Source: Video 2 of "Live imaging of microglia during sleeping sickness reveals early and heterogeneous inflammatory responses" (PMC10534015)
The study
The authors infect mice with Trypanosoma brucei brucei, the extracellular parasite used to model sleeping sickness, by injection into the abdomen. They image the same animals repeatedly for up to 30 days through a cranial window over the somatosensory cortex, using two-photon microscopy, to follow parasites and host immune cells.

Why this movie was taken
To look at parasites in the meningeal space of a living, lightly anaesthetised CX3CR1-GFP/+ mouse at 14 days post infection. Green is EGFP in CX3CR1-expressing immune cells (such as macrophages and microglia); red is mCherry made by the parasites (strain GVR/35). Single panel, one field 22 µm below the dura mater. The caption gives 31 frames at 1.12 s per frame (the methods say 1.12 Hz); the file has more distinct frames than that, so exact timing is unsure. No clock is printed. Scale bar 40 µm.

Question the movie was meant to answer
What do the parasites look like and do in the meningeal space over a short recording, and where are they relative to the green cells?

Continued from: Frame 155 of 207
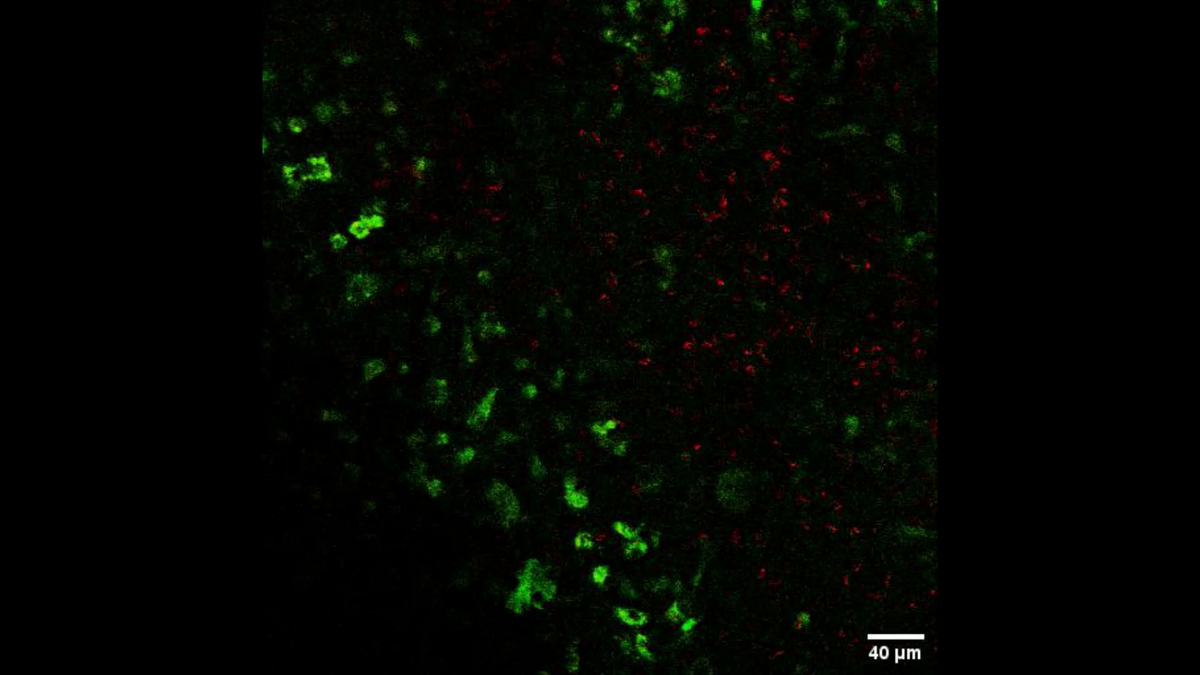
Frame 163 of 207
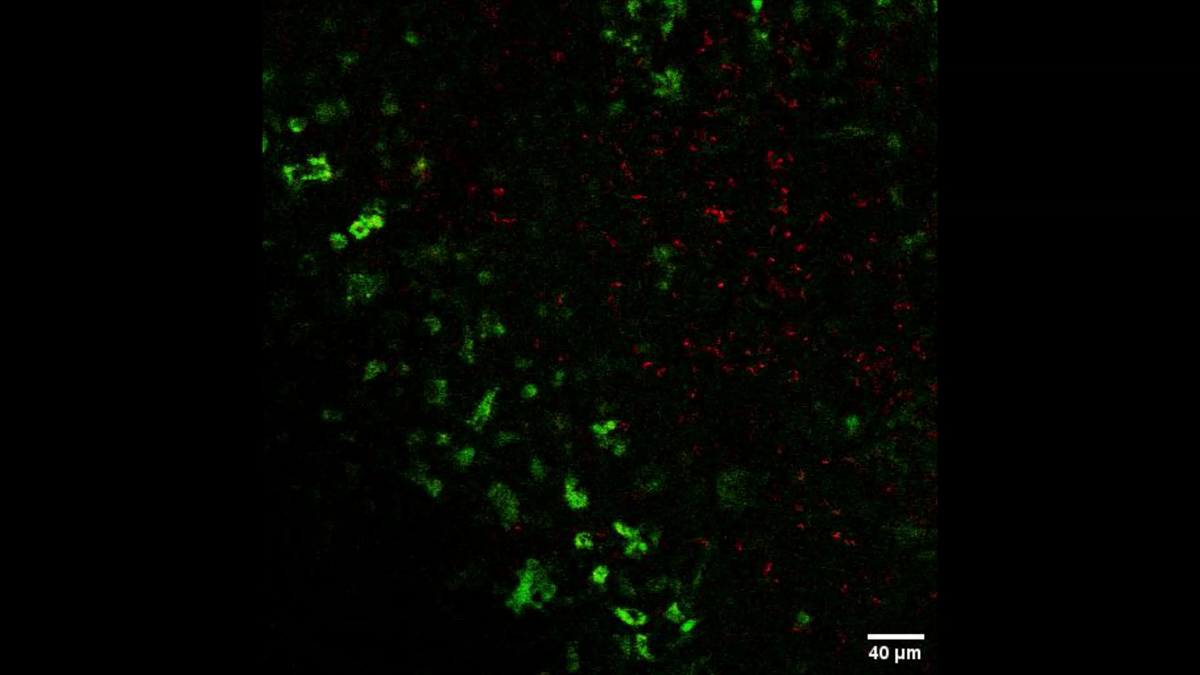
The trypanosomes keep reshaping within small territories, and the isolated pair again looks like two parasites. Its lower piece becomes a thin crosswise streak about 17 µm long, close to a whole parasite, while the upper piece stays a separate compact body. In the dense zone, the L-shaped body spreads into a broad arch, then contracts into a short slanted streak at nearly the same site. The arch spans about 26 µm, so neighbouring parasites may be contributing. A nearby cluster narrows to a slanted row and then opens into a bracket.

Parasites beside EGFP cells continue round them. At the small EGFP cluster, mCherry brightens just beyond where it had dimmed and then draws slightly away from the cell, so this is most simply the same parasite passing along the surface. At the small solitary EGFP cell, mCherry that overlapped the body now lies mainly along its margin, which fits passing contact or depth overlap better than uptake. mCherry persists diffusely at the distant EGFP cell, so uptake there remains unresolved. These EGFP cells themselves stay put.

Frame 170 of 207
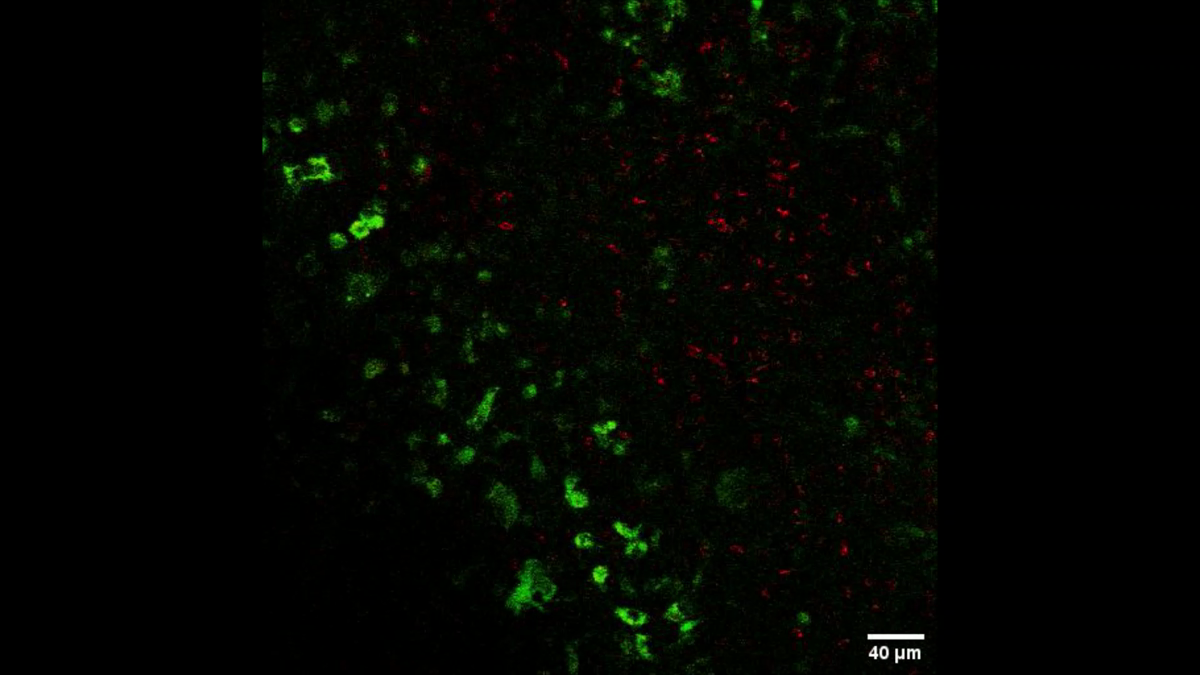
The trypanosomes keep flexing near their sites, and several contacts with EGFP cells now look more like parasites passing alongside than uptake. At the distant EGFP cell, where uptake was unresolved, mCherry that was spread diffusely across the cell now lies mainly on one flank. At the small solitary cell, mCherry moves off the margin to become a compact spot just beyond it. Both EGFP cells hold their places, so the parasites probably did the moving, though depth overlap could have created the earlier contacts. At the small EGFP cluster, mCherry now sits on opposite sides, so a second parasite may have entered the plane there.

The isolated pair stays two separate bodies about 20 µm apart: the upper one spreads into a small arch while the lower shortens from a thin streak to a compact piece. This favours two parasites bending independently. In the dense zone, the slanted streak becomes a branched shape and then a curled cluster, which suggests overlapping neighbours rather than one cell; a dividing parasite is possible but cannot be resolved.

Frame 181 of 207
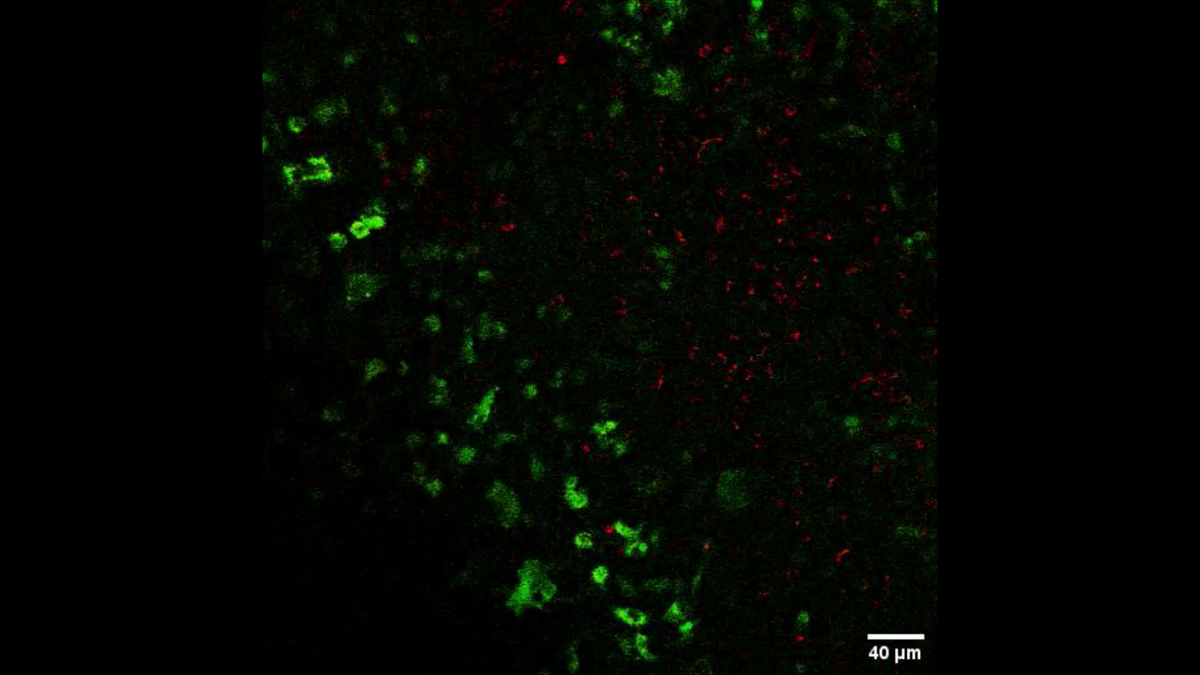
The trypanosomes keep beating locally, and several now show both extremes of bending: folded or end-on, and stretched along the optical plane. One parasite above the isolated pair goes from a slanted streak to a compact round body at the same site, as expected if it curled up or tipped end-on. At the upper side of the dense zone, short pieces give way to a thin, kinked thread about 20 µm long, probably one parasite nearly full length. The curled cluster in that zone contracts to a spot, then becomes a short upright streak, so its branched look was transient and offers no support for division.

Among the EGFP cells, one parasite probably passes from host cell to host cell. The one that had dimmed beside the rounded EGFP cell drifts farther from it as a very faint patch, and a bright body then abuts the next EGFP cell, directly ahead. The faint stage leaves some doubt, but their positions join into one path. mCherry on the distant EGFP cell's flank largely disappears and none accumulates inside, which weakens the case for uptake there. The small EGFP cluster keeps a clear parasite on one side and only a faint trace, now away from the cell, on the other. Most EGFP cells stay put, but the small crawling one is now almost 7 µm from its start after about 27 s, roughly 15 µm per minute.

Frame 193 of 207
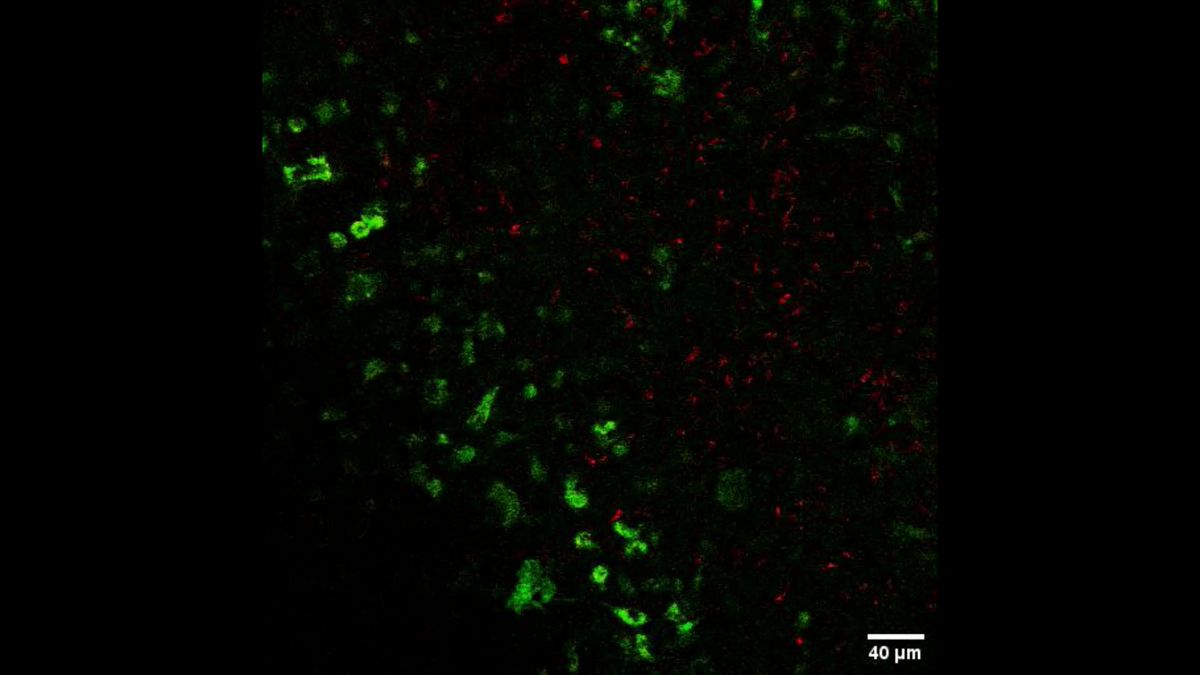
The trypanosomes keep beating locally, and one now shifts along an EGFP cell rather than entering it. The parasite that had newly abutted the lower EGFP cell goes from a compact body at its flank to a slanted streak beyond its upper edge, about 10 µm away. No mCherry builds up inside the cell, again favouring passing contact over capture. The parasite beside the small EGFP cluster spreads from a spot into a short, ragged row, still outside the cells.

In the dense zone, the kinked thread breaks into faint fragments, partly re-forms as a jagged row, then is reduced to a small piece, as expected if a parasite bends through the plane. The isolated pair remains two bodies that change shape separately.

Several EGFP cells show fine extensions or clearer dark centres, while another thin EGFP profile fades. Changes in widely separated cells suggest a small depth shift rather than coordinated protrusion; it could also add to parasites' appearances and disappearances.

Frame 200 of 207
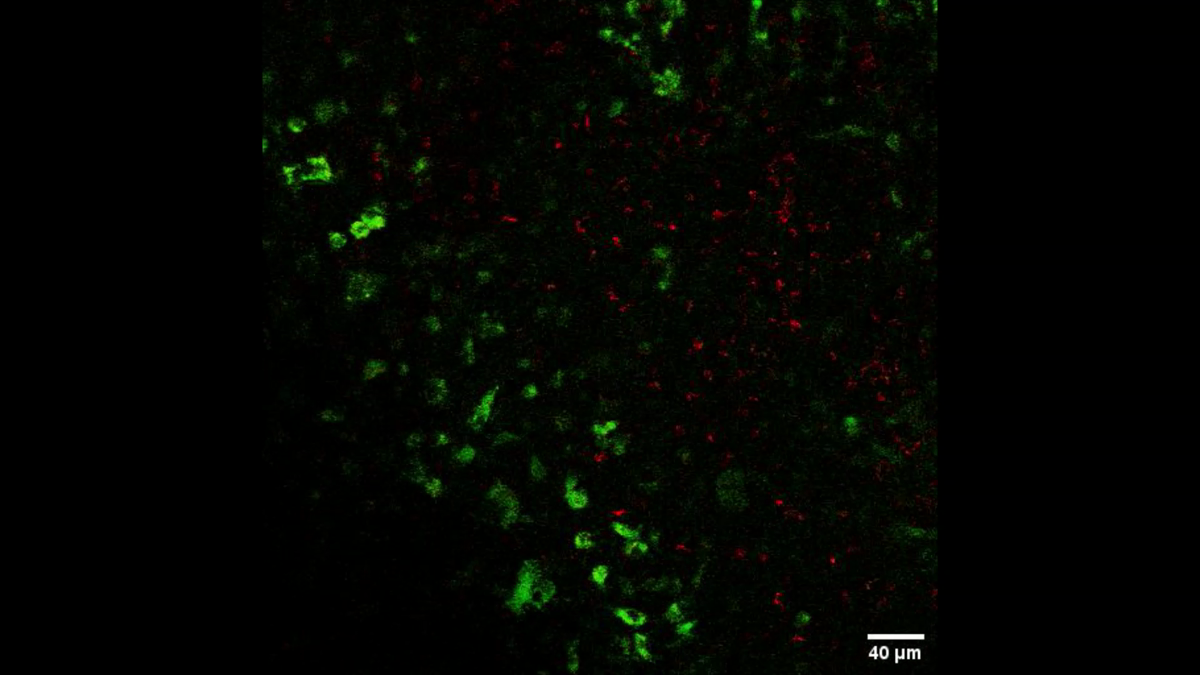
The trypanosomes keep flexing close to their sites, and the two nearest EGFP cells still show no sign of capture. Beside the lower EGFP cell, one parasite goes from a slanted streak to a compact spot to a flat crosswise streak, all just beyond the same edge. Having travelled to this place, it now seems to beat there for about 2 s rather than slide on past the cell. The parasite at the small EGFP cluster draws its ragged row into a compact body, still outside the cells.

Deeper in the dense zone, well away from the kinked thread's site, another thin, kinked body breaks into fragments and a thicker, upright patch takes its place, perhaps a folded parasite or overlapping neighbours. One compact body outside that zone turns crosswise and then disappears, while an upright streak appears about 15 µm away; this could be a short swim or a different parasite.

A fine extension on a large EGFP cell is gone and most cell bodies stay put, supporting a small depth shift over real protrusion.

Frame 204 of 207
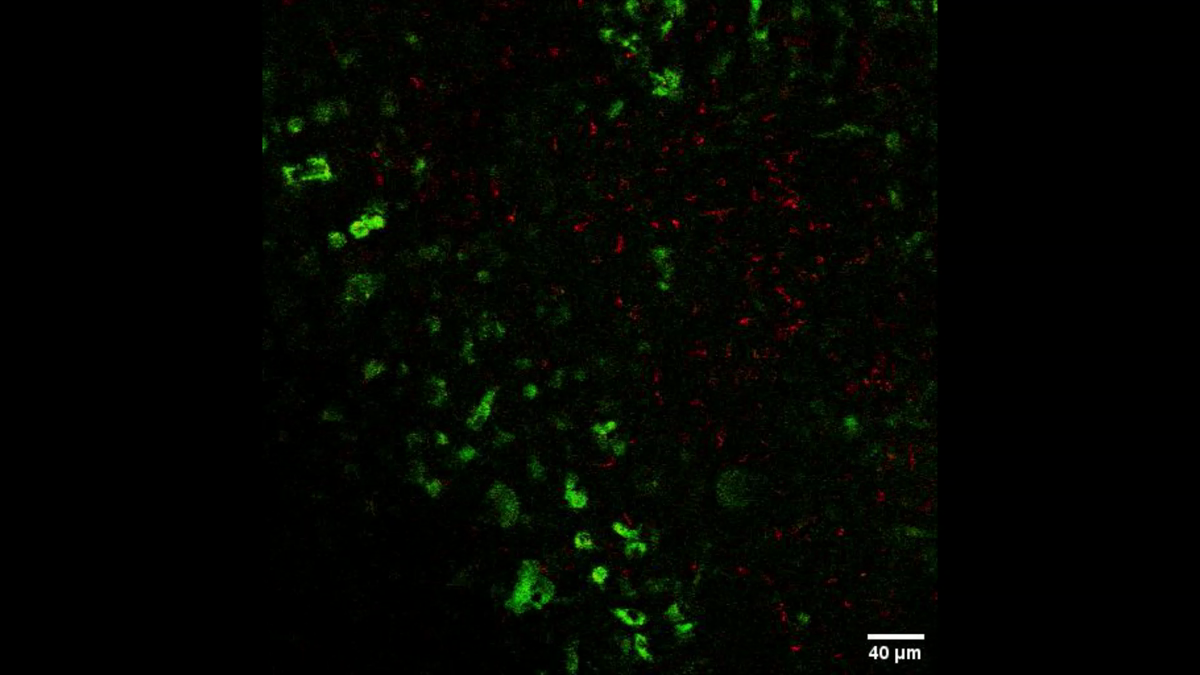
The trypanosomes keep beating locally, and one in the dense zone shows how far a single bend can change its outline. A compact spot there gives way to a thin crosswise streak about 21 µm long at the same site, close to a whole parasite, as if a folded or end-on cell had straightened into the plane. Nearby, the thick upright patch opens into a loose slanted row, which favours overlapping neighbours over one folded parasite.

The parasite beside the lower EGFP cell tilts from crosswise to steep and dims, now lying right against the cell's upper edge. The one at the small EGFP cluster stretches from a compact body into a faint, thin streak, still outside the cells. Both fit flexing partly out of the plane while staying near a host cell. Faint mCherry also appears at the margin of a large EGFP cell, too weak to tell contact from depth overlap.

Nearly all EGFP cells stay put, and none visibly wraps around a parasite. The small crawling one, which has pointed ends, is now about 8 µm from its start after roughly 34 s. Host cells here can therefore migrate, at about 14 µm per minute, far slower than parasites change place.

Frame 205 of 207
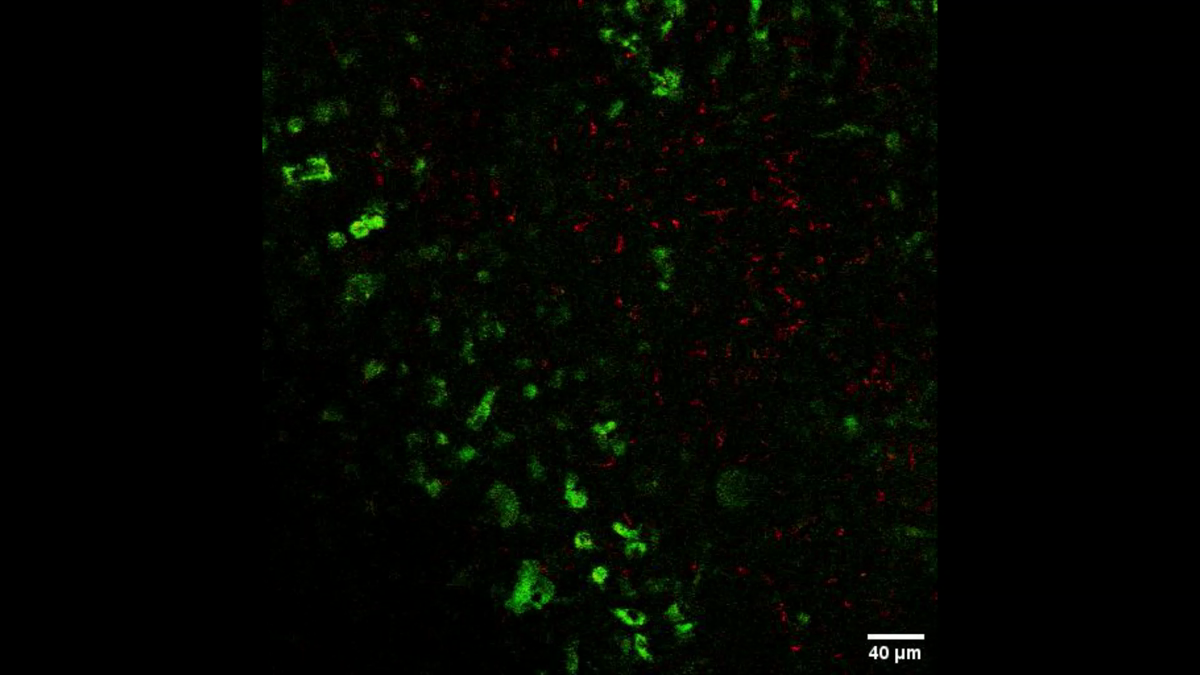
Neither the trypanosomes nor the EGFP cells visibly change over this interval. The thin crosswise parasite and loose slanted row in the dense zone keep their outlines, as do the parasites beside the lower EGFP cell and the small EGFP cluster. Even the faint mCherry at the large EGFP cell's margin is the same.

This is unlikely to mean that the parasites stopped beating, because dozens of independently flexing cells would not all pause at once. More probably the same scan is shown twice: the file has several times more frames than the 31 in the caption. The stillness therefore says nothing about parasite motility, and the unchanged mCherry beside EGFP cells adds no evidence for lasting contact or uptake.

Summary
Extracellular trypanosomes occupy the meninges at day 14 beside host myeloid cells, and the two move very differently. Flagellar beating probably drives the constant reshaping of dozens of mCherry parasites, while almost all EGFP cells keep their places. Frames 91 to 207 hold exactly 31 different scans, each repeated, so the recording spans about 34 s at 1.12 s per scan.

Most parasites writhe near one site but slowly wander. About 65% of the mCherry area in the dense zone is still occupied one scan later, against 5% by chance, and only 11% after 22 s. Parasites that could be followed moved about 3 µm per scan and about 13 µm in 22 s, with almost no common direction, which fits extravascular tissue better than flowing blood.

Beside EGFP cells, some parasites slide along the surface: at the small cluster (frames 140-170) and a solitary cell (frames 114-193). One probably passes along several cells, about 47 µm net in 20 s (frames 136-204). No engulfment or lasting mCherry build-up was visible. One small EGFP cell crawls about 8 µm (frames 91-204), roughly 14 µm per minute.

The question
The movie answers much of it. Parasites look like short, bent or compact bodies, occasionally stretching to nearly full trypanosome length (frames 181, 204). They change shape and place every scan. Mostly they behave like tumbling trypanosomes, which in blood stay within about 25 µm (PMC4752354). Tracking favours slow, isolated parasites, so faster swimmers could be missed.

Most lie in a zone with few EGFP cells: mCherry covers about five times less area within 10 µm of these cells than beyond 25 µm. One optical plane cannot separate touch from overlap in depth. The recording is too short to rule out slower uptake, and without a vessel label, extravascular location is only inferred.

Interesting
First, parasites and EGFP cells stay largely segregated from frame 91 to 207. This could reflect separate meningeal layers, local killing or a tilted plane. I am confident of the pattern in this plane, but not its cause. Depth stacks with collagen and vessel signals, then macrophage depletion, would test it.

Second, beating parasites spread only slowly; the isolated pair stays within about 25 µm, though its members end up somewhat farther apart (frames 91-204). Collagen or crowding may confine them, or they may tumble. Through thinned skull, dural trypanosomes ranged about 29 µm in 12 s at 11-14 days and less later (PMC4400075). Parasites following EGFP cell edges hint that host cells act as obstacles or guides; that is a guess. Faster volumetric imaging with collagen would help.

Third, some EGFP cells show dark centres, one throughout (frames 91-205). Free EGFP usually enters nuclei, so these could be vacuoles, or cells surrounding something unlabelled, including a vessel or a parasite remnant that has lost mCherry. The shape is clear; its meaning is a guess. Nuclear, lysosomal and vessel dyes, with uninfected controls, would distinguish these.

